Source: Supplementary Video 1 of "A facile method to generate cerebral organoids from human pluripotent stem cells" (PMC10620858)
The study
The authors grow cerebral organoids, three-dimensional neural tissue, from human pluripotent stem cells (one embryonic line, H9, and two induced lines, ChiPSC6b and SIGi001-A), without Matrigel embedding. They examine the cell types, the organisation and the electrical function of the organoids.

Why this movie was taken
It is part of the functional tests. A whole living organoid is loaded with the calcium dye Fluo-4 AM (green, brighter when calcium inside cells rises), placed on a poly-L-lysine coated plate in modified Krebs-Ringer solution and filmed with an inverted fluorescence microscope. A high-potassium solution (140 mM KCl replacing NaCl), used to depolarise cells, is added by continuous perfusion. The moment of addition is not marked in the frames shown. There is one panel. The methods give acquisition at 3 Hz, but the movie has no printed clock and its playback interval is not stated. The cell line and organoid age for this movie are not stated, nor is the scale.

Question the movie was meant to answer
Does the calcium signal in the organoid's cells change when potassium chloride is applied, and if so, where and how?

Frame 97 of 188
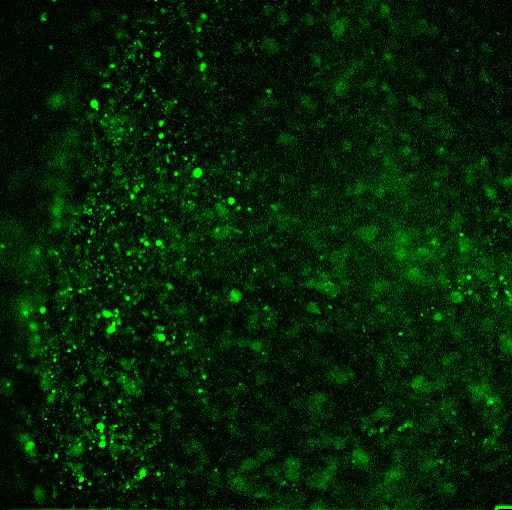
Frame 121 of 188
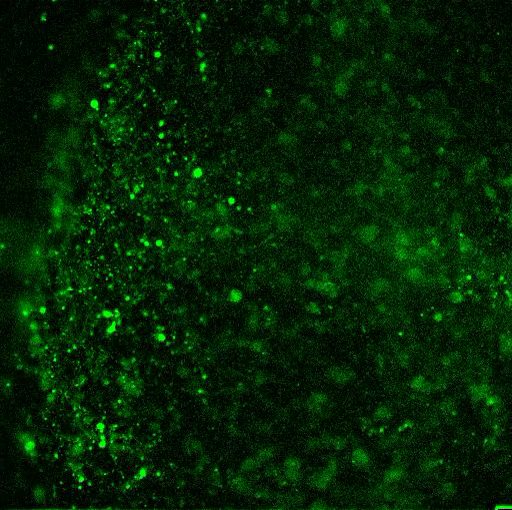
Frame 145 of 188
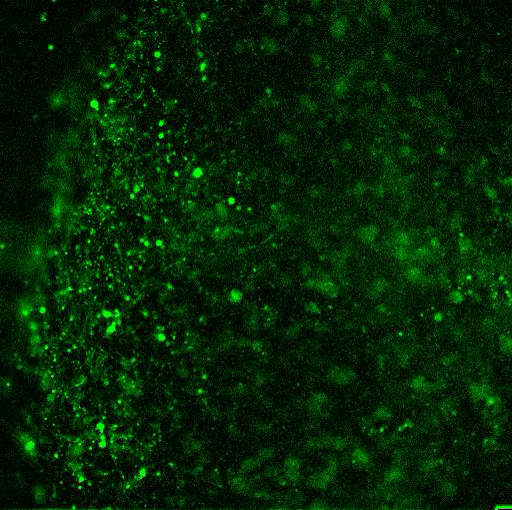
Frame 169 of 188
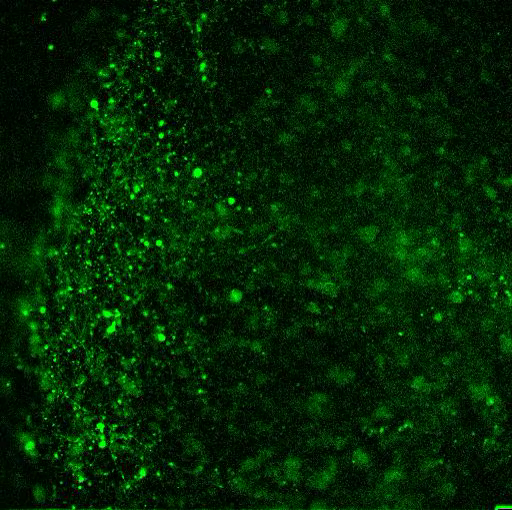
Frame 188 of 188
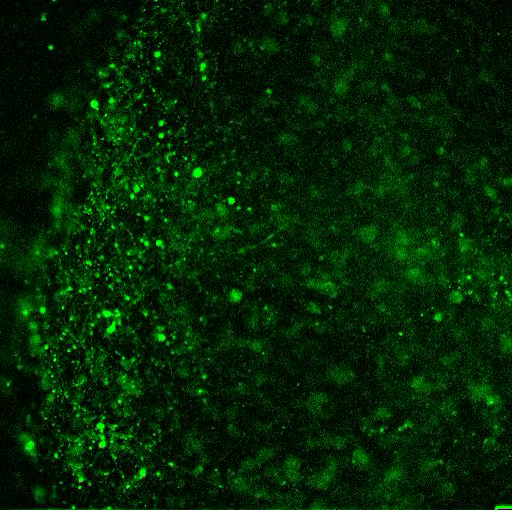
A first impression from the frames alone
Long thin processes light up among cell bodies that remain silent. Seen: one or more fine oblique processes, spanning several cell-body widths, become clear late and persist, while neighbouring somata hold their brightness. Inference: neurites may admit calcium sooner because of their high surface-to-volume ratio, or belong to cells whose somata sit in the depolarised margin, so that excitation spreads along the process ahead of local potassium. Glial processes are also possible.

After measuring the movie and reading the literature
A nerve-like fibre brightens among mostly unchanging cell bodies
In a lab-grown brain organoid filmed during a potassium test, one thin fibre that was faintly visible from the start slowly grows brighter while most, though not all, bright bodies around it stay the same; the paper already says that such connections become visible.

What would settle the mechanism is missing: there is no tetrodotoxin, cell-type stain, z-stack, mark of KCl addition or traced soma, and there is only one movie. What follows concerns one fibre.

The first reader saw fine oblique processes become clear late among cell bodies that hold their brightness. One such process is there, curving from about (241,250) to (286,227), inward of the spot-rich margin. Its contrast rises from 11.4 to 37.4 grey levels while the flanks stay at 34-37. None of 3000 random placements of the same curve nearby reaches its change (max 15.4 against 24.6). Of 33 neighbouring blobs off the fibre, 27 change by 10% or less. Six rise by more, including a diffuse body beside it that rises 25%. "Silent" is therefore true of most, not all.

Two details need correcting. The fibre is faintly visible in frames 1-30 and leaves baseline near frames 55-60, with 63% of the rise complete by frame 139. And only one fibre is clear: four other lines gain 6-9 grey levels against its 23.

It is unlikely to be an artefact: local drift is under 0.1 pixel, the line does not narrow and reference spots do not sharpen. A small local focus change is not excluded.

Neither proposed mechanism is established. Small spots and larger blobs at the same depth respond in similar proportions (25/120 vs 5/39, p 0.35; 17/156 vs 5/55, p 0.80), which gives no support to a surface-to-volume advantage but is a weak test. Along the fibre the inner third reaches half-rise 6-9 frames after the marginal third, with intervals that just exclude zero. This points weakly to a marginal-first order, but slow arrival of potassium would produce it as well as spread within a cell. Against a simple inward front, a deep object at (438,316) rises much earlier, with half-rise near frame 52.

The simplest reading is that the fibre belongs to one of the sparse responding cells. Neurite or glia cannot be decided; Fluo-4 AM is reported to favour glia.

The source paper already says of this video that the signal "clearly shows axonal/dendritic connections" upon calcium entry. Figure 5l plots similarly slow rises in selected responding regions and Figure S6 is patch-clamp only. Faster dendritic than somatic calcium in high potassium is published for cultured neurons. What remains is a count of flat neighbours and a weak order in one fibre: real, but ordinary.

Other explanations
1. Surface-to-volume: thin processes admit calcium sooner or more. About 15% as the main cause. For: a fibre brightens beside flat bodies. Against: small spots and large blobs at one depth respond in similar proportions (above 1.2 F/F0: 25/120 vs 5/39 at x 200-240, Fisher p 0.35; 17/156 vs 5/55 at x 240-300, p 0.80). This is no evidence for it rather than disproof: numbers are small and blob size is an imperfect proxy. Early-frame ridges do not rise consistently. The attached-soma comparison cannot be made.
2. Order along the fibre (excitation or calcium spreading inward, or potassium arriving inward). Half-rise is later at the inner than the marginal third by 5.9-9.2 frames depending on smoothing; bootstrap intervals just exclude zero (0.1-12.2 to 1.0-10.2) and the order remains without the marginal bead (126.8 vs 134.4). This weak result goes against a simultaneous rise. It does not separate spread in the cell (about 10%) from slow potassium arrival, and action potentials would not give a lag of frames at the stated 3 Hz. One fibre only.
3. Focus or swelling: about 5%. Against: checks. A small local z shift is not excluded.
4. Flat bodies cannot report (compartmentalised dye, dead, calcium-saturated): may contribute, about 40%, overlapping with the best explanation. Some are very bright (211), but dim ones (40-60) are also flat.
5. Glial rather than neuronal process: undecided. PMC11727817 states that Fluo-4 preferentially stains glia.

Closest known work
Nearest: PMC10620858 (source, opened): same movie, states that processes become visible on calcium entry. Left over: the measured flatness of 27 of 33 neighbours, the early onset, and a weak marginal-first order in one fibre.
PMC9795003 (opened): cultured rat hippocampal neurons, 50 mM KCl, Fura-2; dendrites faster than soma but smaller in amplitude. Same: processes before somata in high K+. Differs: identified somata that do respond, 2D culture.
PMC11727817 (opened): states Fluo-4 AM preferentially stains glia; mouse slices, electrical stimulation, no KCl test.
PMC10208983 (opened, passages): Fluo-4 spontaneous activity in hESC-derived neural cells; no KCl in the passages found.
PMC7711227 and PMC6664352: reviews, abstracts only.

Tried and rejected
Onset at frame 139: rejected (starts near frames 55-60). All neighbouring bodies silent: rejected (6 of 33 rise by more than 10%). Drift or focus: not supported. Strong propagation (40-frame lag): would have been seen in a synthetic test (118 vs 140); a weak lag remains. Small-versus-large test of surface-to-volume: no difference detected, limited by numbers and proxy. Ridge population test: too few ridges. My first random null may have overlapped the process; repeated with it excluded. Inner-end blob (287,219) as a responding soma: flat, so either not the parent or not responding.

